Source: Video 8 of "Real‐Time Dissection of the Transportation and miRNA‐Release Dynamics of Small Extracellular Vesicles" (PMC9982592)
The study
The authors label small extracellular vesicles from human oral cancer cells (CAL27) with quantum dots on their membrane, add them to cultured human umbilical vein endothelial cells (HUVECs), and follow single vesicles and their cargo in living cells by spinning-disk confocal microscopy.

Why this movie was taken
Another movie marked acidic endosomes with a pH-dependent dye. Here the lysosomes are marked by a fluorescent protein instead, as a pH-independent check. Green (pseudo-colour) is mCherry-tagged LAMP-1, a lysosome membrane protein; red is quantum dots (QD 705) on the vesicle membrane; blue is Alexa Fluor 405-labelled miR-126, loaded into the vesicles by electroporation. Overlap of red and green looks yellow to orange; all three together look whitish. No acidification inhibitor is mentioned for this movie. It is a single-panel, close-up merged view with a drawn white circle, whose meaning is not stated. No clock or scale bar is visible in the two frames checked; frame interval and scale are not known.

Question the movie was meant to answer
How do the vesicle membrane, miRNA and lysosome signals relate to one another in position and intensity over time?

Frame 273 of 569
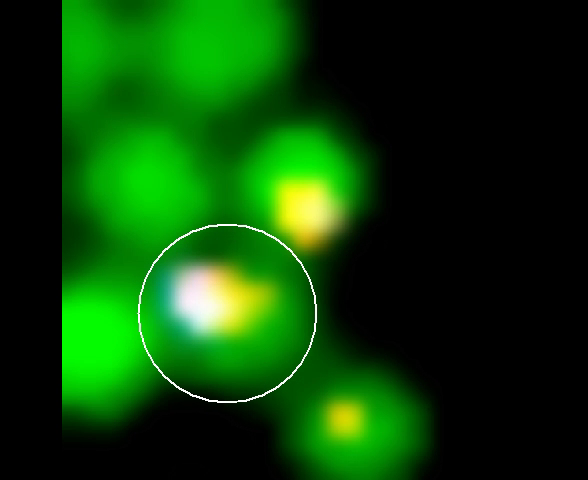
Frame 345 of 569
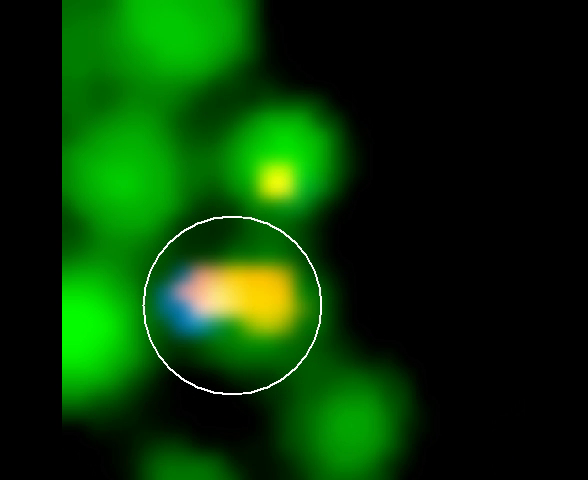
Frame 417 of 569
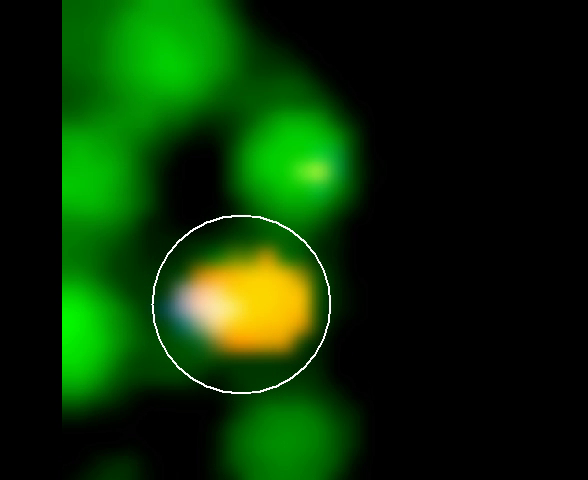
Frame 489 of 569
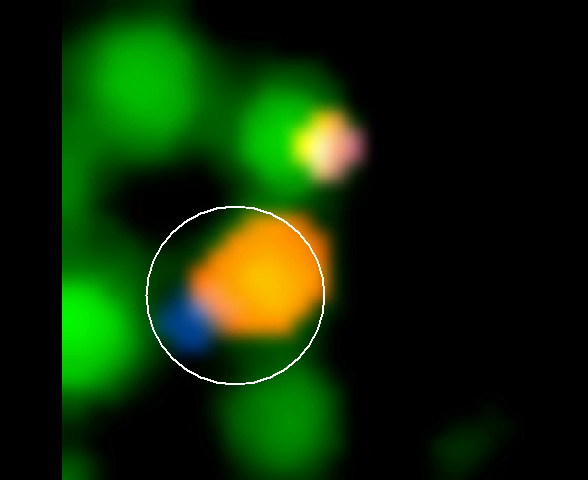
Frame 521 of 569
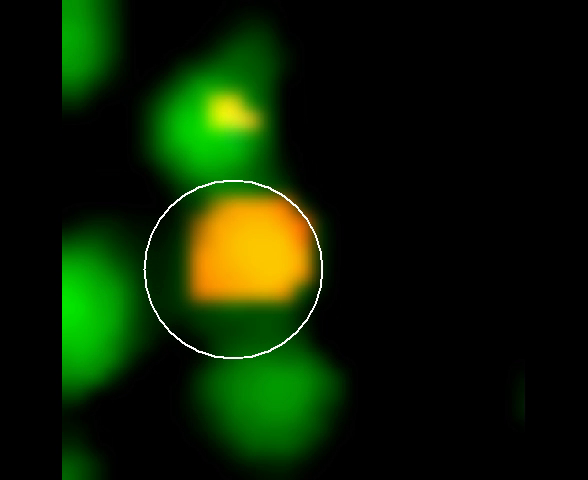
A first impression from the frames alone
MiR-126 separates from vesicle membrane into a compact pocket where LAMP-1 is weak. Seen: from about 276, miR-126 and most of the vesicle membrane form two patches sharing a small overlap. The overlap widens again around 345-422. By 471-489 the RNA patch carries little LAMP-1 and lies at the membrane's edge. It stays a compact spot and never becomes a diffuse haze. Known: cargo RNA must leave its vesicle and cross the endolysosomal membrane to reach the cytosol, otherwise it is degraded. Inference: the RNA could be in a LAMP-1-poor subdomain, a separate docked endosome, a differently loaded vesicle, or at a damaged site of the limiting membrane. Blur, a shared LAMP-1 decline and depth changes prevent calling this escape.

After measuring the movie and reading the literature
RNA parts from vesicle membrane at lysosome's rim
In one lysosome, RNA delivered by a vesicle sits for minutes as a small spot beside the vesicle's membrane label, an event the paper already shows, and the weak lysosome marker there looks like the organelle's ordinary rim.

What cannot be tested comes first: the file is a clipped, single-plane merge of one organelle, with no z-stack, leak control, registration or damage reporter. Whether the RNA is inside or outside the lysosome membrane, and why, stays open.

Vesicle RNA must leave its vesicle and the endolysosome to act. The first reader saw miR-126 draw away from vesicle membrane into a compact pocket where the lysosome protein LAMP-1 looked weak. In 1 of 1 circled organelle the displacement is seen. RNA and membrane centroids go from 29 pixels apart at frame 273 to 59 at 321, fall to 45 and 44 at 369 and 417, and reach 67 at 481. They were also about 40 apart near frame 97 and only 6 at 193, so this is reversible. The neighbouring compartment has the opposite horizontal offset, excluding a uniform channel shift. The RNA spot does not widen, and it keeps membrane signal in 81-96% of frames until 489. The membrane patch grows several-fold, so arriving or refocusing membrane label may drive the displacement.

Green in this movie also follows blue and red by about a quarter of their change. After correcting, green on the RNA side is compared with other directions at the same radius: 103/117, 94/102, 93/86, 68/72 and 55/55. A darker direction exists in 5 of 5 windows. Against this, the RNA side is 6-12% below average in 3 of 5, an amount also found at frames 1-60 when the labels largely overlap; results change with the coefficients; and the synthetic 30% dip is poorly detected at 489-521. So a deep LAMP-1 pocket is not supported from 276 to 489, and a shallow one, or one after 489, is not excluded.

Separation repeats in 1 of 2 other movies opened. In S7 the RNA often lies outside LysoTracker, which favours the authors' reading. In S9, with acidification blocked, an RNA patch sits in LAMP-1 with little membrane label until about frame 801; no separation was watched there.

The authors already show this event: Fig S9c marks "transient retention" of RNA after separation, and the text places RNA near the outside of the endosome in S7. Lipid nanoparticle work has seen RNA and lipid part within single endosomes, RNA staying as a tethered focus. What is left is a time course in one organelle. My best reading is two labels in different parts of one lysosome (55%), with touching compartments next (25%). Interest is low.

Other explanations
1. Two vesicles or touching compartments, one RNA-rich, one QD-rich (about 25%). For: QD area rises from about 160 blocks (193) to about 800 (465); the RNA core keeps QD signal to about 489. Against: a depth change could do the same. Not tested: 3D.
2. RNA crossing the membrane and retained just outside (authors' reading, about 10%). For: S7 RNA with green near 0; the paper's HCQ and reporter data. Against: no haze seen, QD stays on the RNA spot to about 489, rim-level LAMP-1. Not tested: damage or cytosolic reporter.
3. LAMP-1-poor subdomain or damage site (about 7%). For: 6-12% deficit in 3 of 5 windows. Against: 7% excess at 420-471, equal at 489-521, and a similar deficit at frames 1-60. A shallow dip is not excluded.
4. Channel offset only (about 3%). Against: opposite signs in the neighbour, change with time.

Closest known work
Nearest: PMC9982592 (source, opened): the same event, shown as separation and transient retention. Left as new: only the measured offset time course, its reversals, and the rim comparison, in 1 organelle.
PMC12217163 (opened): LNP lipid and siRNA separate within single endosomes, siRNA staying as a confined membrane-tethered focus, with galectin-9 at such nanodomains. Same: carrier and RNA apart, compact RNA. Differs: LNPs, often early endosomes, damage reporter.
PMC8666849 (opened): mRNA beside or at tips of recycling tubules; LAMP1 compartments judged unlikely escape sites. Differs: LNPs, super-resolution.
PMC3764215 (opened): flavivirus nucleocapsid trapped for minutes in endosomal carrier vesicles until back-fusion. Differs: virus, dequenching.
PMC12949999 (opened): live EV fusion assay with VSV-G EVs and galectin-3 control. PMC13171887 (listing only): title reports lack of evidence for CD63-EV cargo release.

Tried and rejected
First circle tracking gave no output, redone. Raw green under the RNA was abandoned as a LAMP-1 measure because of leak. Uniform channel offset rejected. Spill from the bright left compartment: rough estimate 2-20 grey levels at 150-521, but an implausible 239 at 1-60, so not used; real spill would make RNA-side LAMP-1 look too high. Uniform lamp flicker or bleaching as the cause of blue alternation not supported after frame 150 (anti-phase), though in phase (+0.39) before. Withdrawn from my first version: S9 as a separation event, and a conflict with the paper's 10 s.

